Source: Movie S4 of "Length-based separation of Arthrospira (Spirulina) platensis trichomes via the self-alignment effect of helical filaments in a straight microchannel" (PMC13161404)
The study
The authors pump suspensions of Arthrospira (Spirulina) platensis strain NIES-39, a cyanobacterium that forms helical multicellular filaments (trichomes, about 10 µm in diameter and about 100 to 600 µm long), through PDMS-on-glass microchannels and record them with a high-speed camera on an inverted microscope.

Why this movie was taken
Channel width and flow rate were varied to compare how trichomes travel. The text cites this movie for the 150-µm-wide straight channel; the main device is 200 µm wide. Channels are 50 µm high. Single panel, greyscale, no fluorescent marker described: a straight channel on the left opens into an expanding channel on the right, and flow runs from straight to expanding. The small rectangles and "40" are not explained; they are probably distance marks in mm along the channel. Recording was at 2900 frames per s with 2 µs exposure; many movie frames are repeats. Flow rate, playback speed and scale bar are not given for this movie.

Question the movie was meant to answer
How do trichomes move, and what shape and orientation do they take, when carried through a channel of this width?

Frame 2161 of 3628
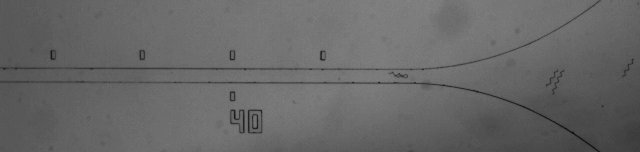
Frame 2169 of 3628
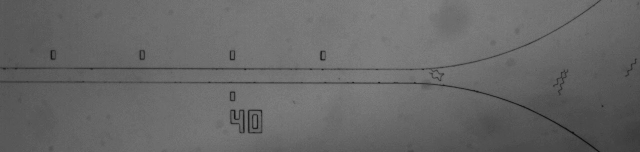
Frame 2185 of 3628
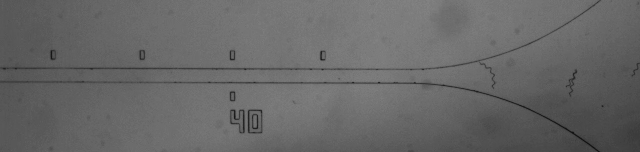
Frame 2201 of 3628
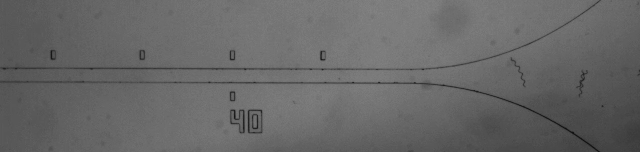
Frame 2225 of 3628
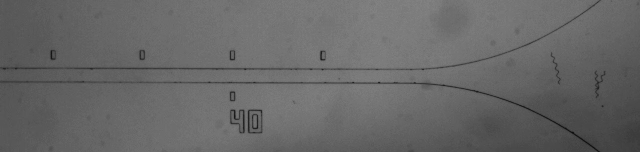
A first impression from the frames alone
Two coils pass through each other's outlines in a channel that looks too shallow to stack them. Seen: one trichome overtakes another in the straight channel. In the expansion their outlines merge, fork (2201, 2225) and part (2278, 2297) with turns intact. By eye, using marks 1 mm apart, the projected coils are roughly 35-45 µm wide, blur included. Inference: two round helices of that width need about 70-90 µm if stacked, but the channel is 50 µm high. The notes' reading that they pass at different heights without touching is therefore doubtful, if the expansion has the same height. Either the turns mesh and slide through each other, probably lubricated by sheath polysaccharide, or confinement flattens the coils into nearly planar waves. Both would be unusual for a coiled bacterium.

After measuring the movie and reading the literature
Spiral bacteria pass across each other without tangling
One pair of coiled cyanobacterial filaments, swept through a very thin channel, crossed twice in view without tangling; their measured shape suggests that they ride at different depths with their open turns partly interleaved, but whether they touch could not be tested.

Spirulina filaments are open corkscrews. In this movie one pair crosses twice: the long filament overtakes in the straight channel (2038-2080) and the shorter one retakes the lead in the wide chamber (about 2171-2276). Both crossings end in clean separation with the coils intact. The first reader asked how this is possible in a channel only 50 um deep.

What could not be tested comes first: the movie gives no depth, no measured chamber height and no direct sign of touching.

The event is real. Fitting both coils together in 22 frames reproduced the images (R2 0.88-0.95), and each coil kept its own length and pitch. Centreline radii are 13.7 and 12.5 um; with a 6-10 um filament the coils are 31-37 um wide, within the published 20-60 um.

The reader's sum of 70-90 um treats coils as solid cylinders. Corkscrews with a 70-83 um pitch have large gaps. On the fitted paths, round rigid coils need 55-60 um for 6-8 um filaments and 64 um for 10 um. So the turns must partly interleave, and most of the paradox disappears, but a few micrometres are still missing against the nominal 50 um that the Methods give for the device. Measurement error reaches about 51 um; axis tilt, elastic give or a slightly deeper chamber could supply the rest.

Full flattening is unlikely for the long coil: while the two are apart its pattern shifts 2-3 rad at constant width, as a rolling round corkscrew would. The short coil shifts too little to tell, and mild flattening would also solve the space problem.

Do they nudge each other? Against isolated filaments, the short coil drops from 0.99 to 0.91 in part of the overlap and recovers, while the slow coil rises from 0.76 to 0.82. But one overlap frame shows no change in either, and one of five reference tracks dips by as much. Apparent roll changes coincide with changes in fitted length. I treat coupling as unproven.

Overlaps also occur in three of four other movies; two in S1 and one in S3 separate cleanly, and one in S5 leaves the view first. The authors excluded overlapping filaments; Figs 1 and 8 show single ones. I did not open Figs 2-5, 7, 9, 10 or the supplement plots. The nearest related paper opened is theory on flagellar tangling. What is left as new is one documented crossing pair with a clearance estimate: a modest result. Side-view imaging of more pairs would settle depth and contact.

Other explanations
1) Full stacking, no interleaving (about 5%): two 31-37 um coils need over 60 um; Methods give one 50 um SU-8 layer and model 50 um in the expansion.
2) Contact-free interleaving with only fluid coupling, or none (included in the best reading; cannot be separated from light contact): strictly rigid fit needs 55-64 um, noise reaches about 51 um.
3) Flattened coils (about 10-15%): a section 0.65-0.8 of round would fit in about 40-51 um depending on thickness. Against a rigid planar wave: L's phase travels 2-3 rad at constant amplitude while apart. This excludes full flattening for 1 of 2 coils; mild flattening, or S flattened, is not excluded.
4) Sheath-polysaccharide lubrication: no test possible in this movie.
5) Artefact, e.g. swapped identities (<3%): lengths and pitches differ and stay with each coil.

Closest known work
Nearest opened: PMC7242426 (passages): geometry of when two rigid bacterial flagellar helices can tangle. Same: helix-pair interpenetration. Differs: flagella in a swimming bundle, no shallow channel, no passing in flow. Left as new: an observed pair of helical trichomes crossing in a channel too shallow to stack them, with a clearance estimate. PMC13161404 (source, opened): same device, overlaps excluded. PMC8229077 (opened, passages): A. platensis outer helix 20-60 um, trichome about 5-7.5 um, in line with my widths. PMC5945045 (opened, one passage returned): helical versus straight trichome mechanics, no pair result seen. PMC11499643 (search opening only): gliding filamentous cyanobacteria entangle. Six searches returned no report of such a crossing; this is not proof of absence.

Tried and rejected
First joint fit lost S through a bad start; redone with velocity prediction. In-phase nesting, which would need only one filament thickness of offset, fails: pitches differ and axes cross at about 25 degrees. Random-phase runs (n=60): offset at or below 14 um in none at 8 um thickness, 12% at 6 um. Fully planar coil rejected for L only. Handedness sign does not change the answer. Axis tilt in depth was not modelled. Speed and roll coupling kept only as suggestive after checking against reference tracks and single frames.

